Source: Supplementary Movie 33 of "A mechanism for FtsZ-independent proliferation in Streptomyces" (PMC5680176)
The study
Streptomyces venezuelae is a bacterium that grows as branching filaments (hyphae). FtsZ is the central protein of bacterial cell division. The authors deleted ftsZ, broke the mycelium into pieces by repeated passage through a pipette tip, and followed individual fragments by time-lapse microscopy.

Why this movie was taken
It is one of a set of examples (Movies 32-34) of what ΔftsZ fragments do after mechanical fragmentation. Fragments, typically 5-10 µm long, were loaded into a CellASIC ONIX microfluidic chamber with flowing medium at about 32 °C. The view is a single greyscale panel, apparently phase contrast, without a fluorescent marker; cells with intact contents look dark. The text does not identify the dark square object. The medium (probably TSB) and frame interval are unsure for this movie; the methods give 5-15 min between images in general. There is no printed clock or scale bar in the frames seen.

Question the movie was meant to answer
What happens to a ΔftsZ fragment over time, and if its shape or size changes, where on the fragment does this occur?

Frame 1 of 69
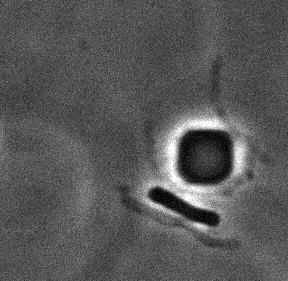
The dark rod is a piece of a Streptomyces hypha that cannot make division septa. In normal Streptomyces, hyphae elongate at their tips, where DivIVA-based polarisome complexes direct new wall synthesis, and branches arise when new DivIVA foci form on the lateral wall. FtsZ is not needed for this growth; it builds the occasional vegetative cross-walls and, later, the sporulation septa. Without cross-walls, a broken ΔftsZ hypha has no ready-made wall to stop its cytoplasm draining out, but it may not be an open tube. In the related S. coelicolor, an ftsZ mutant still forms cross-membranes, about one every 7 µm, which could dam a broken hypha (PMC4909990). This fragment could therefore have survived behind an existing membrane or by resealing at the break, and to regrow it must use an existing tip or set up a new growth site.

At the start, this fragment appears to have kept its contents: it is uniformly phase-dark along its length, slightly bent, with smooth blunt ends and no visible branch or constriction. Darkness indicates dense cytoplasm but does not prove viability, and phase contrast can show neither internal membranes nor which end, if either, is an original tip. The faint, thin strands nearby are perhaps emptied hyphal remnants or out-of-focus material. The square object is a chamber support post: the sister movies show a regular array of identical ones. No growth can be judged yet.

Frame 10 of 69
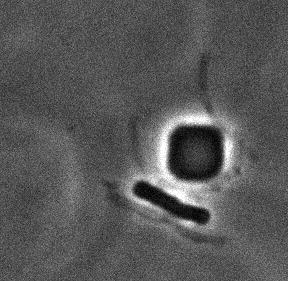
The fragment is staying sealed and probably beginning to enlarge, but it has not restarted fast hyphal tip growth. It stays evenly dark throughout, so its envelope is still holding dense cytoplasm, which supports the idea that the broken ends are closed. Measured against the post, which drifts along with it, the fragment lengthens gradually by perhaps 7% and looks slightly thicker, although a focus change could account for some of the width.

A small increase in both dimensions could reflect swelling under turgor, slow wall synthesis along the flanks, or the first growth at an end. Most of the displacement is at the end that projects beyond the post, but the whole fragment could also have slid, so I would not assign a growth site yet. Neither end has narrowed into a new tip, and no lateral bulge marks a branch. Perhaps the fragment is still building a new polarity site, but DivIVA is not visible here. The pale neighbouring strands show no recovery, consistent with emptied hyphae.

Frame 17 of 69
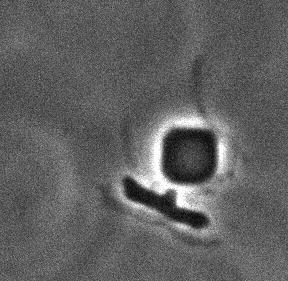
The fragment is regrowing: it has opened a growth site on its flank, and one end appears to be starting another. A small bump appears mid-fragment beside the bend, on the side facing the post, and enlarges steadily into a short stub. This is most likely a new branch, with wall synthesis probably organised by a newly formed or reactivated DivIVA focus. A turgor bulge through weakened wall could start similarly, but sustained outgrowth while the parent stays dark favours a branch.

The end that projects beyond the post stayed blunt at first, then became narrower and skewed toward one corner. Using the stub as a landmark, that arm gains about 15% in length over the second half of this interval, while the other gains about 9% and stays rounded. Elongation is therefore greatest at the narrowing end, but the rounded end is not idle; it may be adding wall there before any narrow tip has formed. Growth that starts off-centre suggests a newly made tip rather than a resumed one, though the fragment's earlier history is unknown. Regrowth plainly does not require FtsZ.

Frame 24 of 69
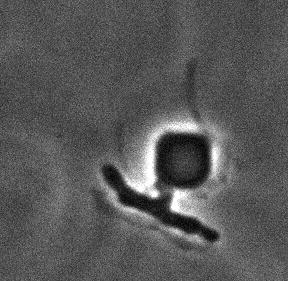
The fragment is now growing from three sites: the branch and both ends. The rounded end, which had lengthened only a little without narrowing, begins to taper soon after the interval starts and then pushes out a finger of its own, narrower than the parent. The first end keeps extending steadily at an angle to the old axis. Each arm, measured from the branch base, has gained about 40-50% of its length, while the shoulders marking the old blunt ends stay recognisable and about as far apart. New length is therefore added beyond the shoulders, as expected for polar growth, probably directed by a DivIVA focus at each tip. The step in width at both ends favours newly established tips, and at least one presumably arose at or near a broken, sealed end.

The branch reaches the post; a small grey projection by the post's near corner may be its tip deflecting along the obstacle, although the halo there obscures it. The whole fragment stays dark, so the envelope is still holding while these sites grow.

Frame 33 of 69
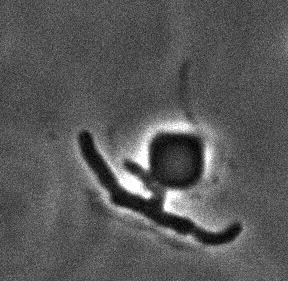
The fragment is now rebuilding a small mycelium by tip growth, with all three sites active at once. The two end outgrowths each roughly double in length or more, while the old shoulders stay about the same distance apart, so the original piece between them adds little or no length. The branch has evidently met the post and turned: its tip emerges past the near corner and extends into open medium, supporting the earlier guess of deflection. All three tips gain broadly similar lengths, as if none dominates, although the post hides part of the branch.

The later-starting end curves increasingly toward the branch side, perhaps because wall is inserted unevenly around its tip; flow or contact with the chamber could also bend it. The narrow neck where it left the old end persists while the hypha beyond is wider. This is probably the mark of a new tip breaking out, not division, and both sides remain dark.

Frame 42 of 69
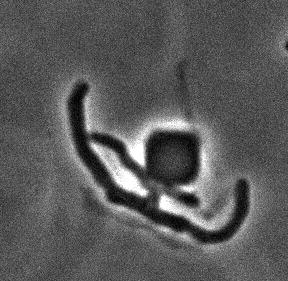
The fragment is still extending all its existing hyphae and has opened a fourth growth site. A small tip emerges from the branch system beneath the post and lengthens into a short dark hypha, pointing roughly opposite to the first branch tip. Its origin is hidden. A new lateral DivIVA focus is one possibility; another is a focus left behind when the first tip split or was deflected. In S. coelicolor, most traceable new branches arose from foci split off a growing tip's own DivIVA focus (PMC3297577).

The first branch tip turns toward the neighbouring arm and ends up touching it or nearly so. I see no evidence of fusion, and phase contrast could not distinguish fusion from contact or overlap. Both end hyphae lengthen substantially, while the shoulders of the original piece stay about equally spaced. In the last two frames or so, the earlier-starting end abruptly changes direction, its tip veering toward the post side and leaving a corner on the opposite flank, so its polarisome has probably moved off-centre. The later-starting end keeps its earlier curve as its newest part turns further, which favours directional change at the tip over bending of the whole hypha, though flow may still steer it.

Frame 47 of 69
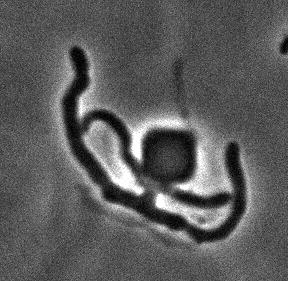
The fragment keeps extending all four tips, and the first branch now shows what happens when a growing tip meets an obstacle. Its tip stays against the neighbouring arm, but the hypha keeps lengthening and bows progressively outward into an arch, with the tip turned back along the arm. Turgor-driven wall addition at a trapped tip would probably buckle the flexible hypha behind it this way; repeated steering of the tip could add to the curve. The bowing favours contact over fusion, though it does not exclude it.

The fourth hypha roughly doubles its visible length and reaches the later-starting arm. The earlier-starting end makes a second sharp turn, opposite in sense to the one it has just made: a narrower tip grows out off-centre, leaving a shoulder on the post side, so the hypha now zigzags. The polarisome has probably shifted or reassembled there again. A slight corner on the outer bend of the later-starting arm could be an incipient branch, but is too small to call.

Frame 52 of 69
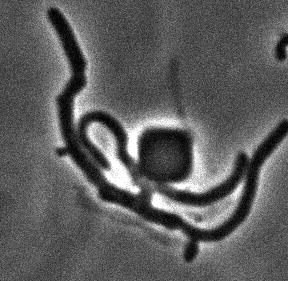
The fragment is now branching from its regrown hyphae as well as extending them, so it has six growth sites. The corner noted on the later-starting arm is now confirmed as a branch: it sprouts first and becomes a stub with a narrow neck and wider tip. A smaller one follows on the earlier-starting arm. Both emerge well behind active tips, on outer, convex flanks, where new DivIVA foci tend to form in other Streptomyces, perhaps because the membrane is most inwardly curved there.

The first branch no longer buckles further; its tip slides back along the neighbouring arm and ends as a distinct free end, making fusion there very unlikely. The fourth hypha presses into the later-starting arm, which swings outward and loses part of its curve. The push is probably turgor-driven growth, though flow or steering by the arm's own tip could contribute. The fourth tip then turns and slides alongside, also without sign of fusion.

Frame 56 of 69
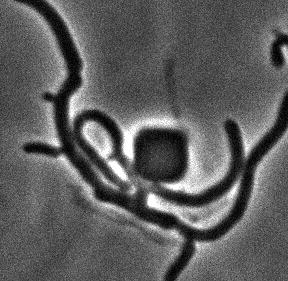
The fragment is multiplying its growth sites: at least seven are now established, and the two young branches have become true hyphae. One lengthens several-fold but keeps its narrow neck; the other at least doubles and reaches the edge of the field. The two end tips also grow out of view, so they can no longer be followed. A seventh tip emerges as a thin spur at the outer corner left by the earlier-starting arm's first sharp turn, not at the shoulder of its second. This fits a patch of DivIVA left behind when that tip shifted, which then matured into a branch focus, although a new focus attracted by the curved wall would look the same.

The fourth hypha grows past its contact with the later-starting arm and curves away freely, making fusion there very unlikely. The first branch's tip instead tracks back to near its own base, nearly closing a loop, so hyphae seem not to avoid one another at this range. A small point on that loop's inner side may be another branch, but halos between close hyphae obscure it. The visible hyphae stay dark, with no sign of leakage.

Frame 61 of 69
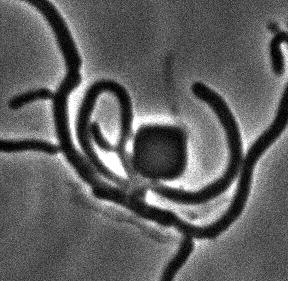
The fragment now has at least eight growth sites, because the doubtful point inside the loop proves to be a branch. It starts on the loop's inner side, but at a local kink near the post, so it need not contradict the preference for convex wall. It crosses the loop, meets the opposite limb of its own parent hypha, then turns and grows along it, again without visible fusion.

The loop resumes buckling. Its far end rises and its distal limb pulls away from the neighbouring arm, while the first branch's tip stays lost in the crowded region near its own base. The tip is probably wedged there, so turgor-driven tip growth pushes the hypha out behind it.

The shoulder spur lengthens several-fold into a curved hypha, the branch below it leaves the field, and the fourth hypha keeps extending in its arc. The original piece, meanwhile, hardly changes length. Eight tips are thus apparently sustained by cytoplasm that remains dark and without visible partitions, though phase contrast could miss thin membranes.

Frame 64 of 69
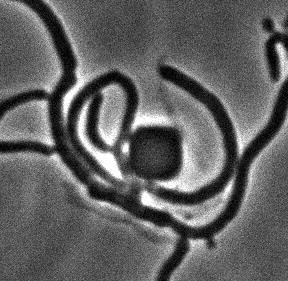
The fragment's mycelium opens at least a ninth growth site while its established tips keep extending. A thin spur emerges from the outer, convex bend of the later-starting arm, close to its existing branch, so proximity to that branch does not prevent a new site. Its position fits a new DivIVA focus on curved wall, like the earlier side branches.

The branch inside the loop lengthens and thickens beyond a neck that stays narrow, and its tip slides along the loop's distal limb toward the far end without yet reaching the bend. Meanwhile the distal limb bows back toward the neighbouring arm, reversing its earlier withdrawal, and a gap opens along most of the inner branch, leaving contact mainly near its tip. The branch is probably acting as a strut, pushing the loop outward by turgor-driven growth, although continued growth of the trapped first tip could also feed the bulge.

The fourth hypha extends by roughly three hyphal widths, and the shoulder-derived branch leaves the field. The original piece again barely lengthens.

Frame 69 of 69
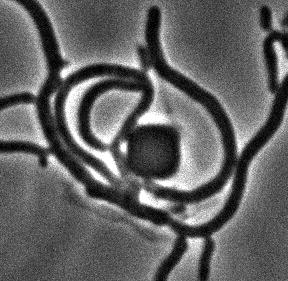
The regenerated mycelium is still adding tips, now at least eleven and perhaps thirteen. A spur emerges from the sharply curved outer wall at the loop's far end, reaches the fourth hypha and turns alongside it. It appears just before the inner branch's tip arrives beneath that bend, so it is probably a separate branch rather than that tip crossing under. Another starts near the base of an existing side branch; like the inner branch and the loop's spur, it is a branch of a branch. A short point now projects from the shoulder left by the earlier-starting arm's second turn, a likely but still very short branch. A small dark body also appears and enlarges between the original piece's later-regrown shoulder and the fourth hypha. It is probably another new tip, but it is partly out of focus, so I cannot tell whether it comes from the original piece, the fourth hypha or a hidden tip passing underneath. The spur on the later-starting arm becomes a hypha that leaves the field.

The inner branch keeps lengthening and bows while the loop widens and displaces the neighbouring arm. This supports the strut idea: turgor-driven growth is probably doing the pushing, perhaps helped by the trapped first tip. The fourth hypha turns and extends freely.

The original piece remains about the same length. This fragment therefore answers the question by growing from new tips at both ends and its flank, and then by repeated branching, all without FtsZ.

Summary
Streptomyces hyphae lengthen by adding wall at tips and branch by making new tips, usually under DivIVA control; FtsZ builds cross-walls but is not needed for this growth. The ΔftsZ fragment stayed phase-dark from the start, so its ends were probably sealed, either by new membrane or by cross-membranes, which an S. coelicolor ftsZ mutant still makes (PMC4909990). It lengthened by only about 7% through frame 10. By frame 17 (about 1.3-4 h, assuming 5-15 min per frame; the supplement gives 5 min for other movies from this chamber, so the shorter times are likelier) a branch had emerged from its flank and one end was narrowing. By frame 24 (about 2-6 h) the flank and both ends were growing as distinct tips. A fourth tip appeared from the branch system by frame 42 (3.4-10 h), and the regrown end hyphae were themselves branching by frame 52 (4-13 h). The earlier-starting tip advanced about twice as fast per frame around frame 50 as between frames 24 and 33, so tips sped up while their number rose, to at least seven at frame 56 and eleven, perhaps thirteen, at frame 69 (about 6-17 h). The original piece hardly lengthened after frame 24. Meanwhile the flank branch, blocked by its neighbour, buckled into a loop. I saw no clear lysis or visible partition.

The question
The movie answers this clearly for one fragment: it survived and regrew into a small branched mycelium. Growth began as a lateral branch and mainly at one end (frames 10-17); the other end lengthened slightly then, and formed its own narrow tip at 17-24. The old blunt shoulders stayed about equally spaced from frame 24 to frame 69, so new length came from the outgrowths, not from the original piece. Later sites arose mostly on new hyphae (42-69); one late candidate beside an old shoulder (66-69) has an unclear parent. The slight early enlargement (1-10) cannot be assigned to a site. The sister movies agree that new tips form at ends and flanks, but regrowth is not assured: in Movie 32 one fragment regrew, a second lost its contrast within the first three frames, and a third stayed dark without visible growth to the end. This movie does not show which end was broken, how it was sealed, where DivIVA sat, or how often fragments regrow.

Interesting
1. Both ends regrew as narrower outgrowths, the first off-centre (frames 17-24). Sealed ends may need a new polarity site rather than simply resuming growth. I am moderately sure, because the ends' history is unknown. Filming DivIVA-mCherry and a membrane dye from before fragmentation, with fluorescent D-amino acids for new wall, would test it.

2. Several branches arose at shoulders or outer bends (frames 47-69), but one began inside the loop. One end hypha turned sharply twice (41-45), and a branch later came from the first corner (52-56) and probably from the second (68-69). Curved membrane may attract DivIVA, or a shifting tip may leave some behind, as tip foci do in S. coelicolor (PMC3297577). I am confident of the positions, less of the cause. DivIVA imaging in hyphae bent by microchannels could separate these.

3. The blocked branch buckled, and its inner branch apparently propped the loop open (frames 42-69). Growing tips may generate enough force to deform hyphae, with little avoidance of neighbours. Buckling is fairly secure; the strut is tentative. Tracking wall markers, applying osmotic shifts and laser-cutting the inner branch would test it.

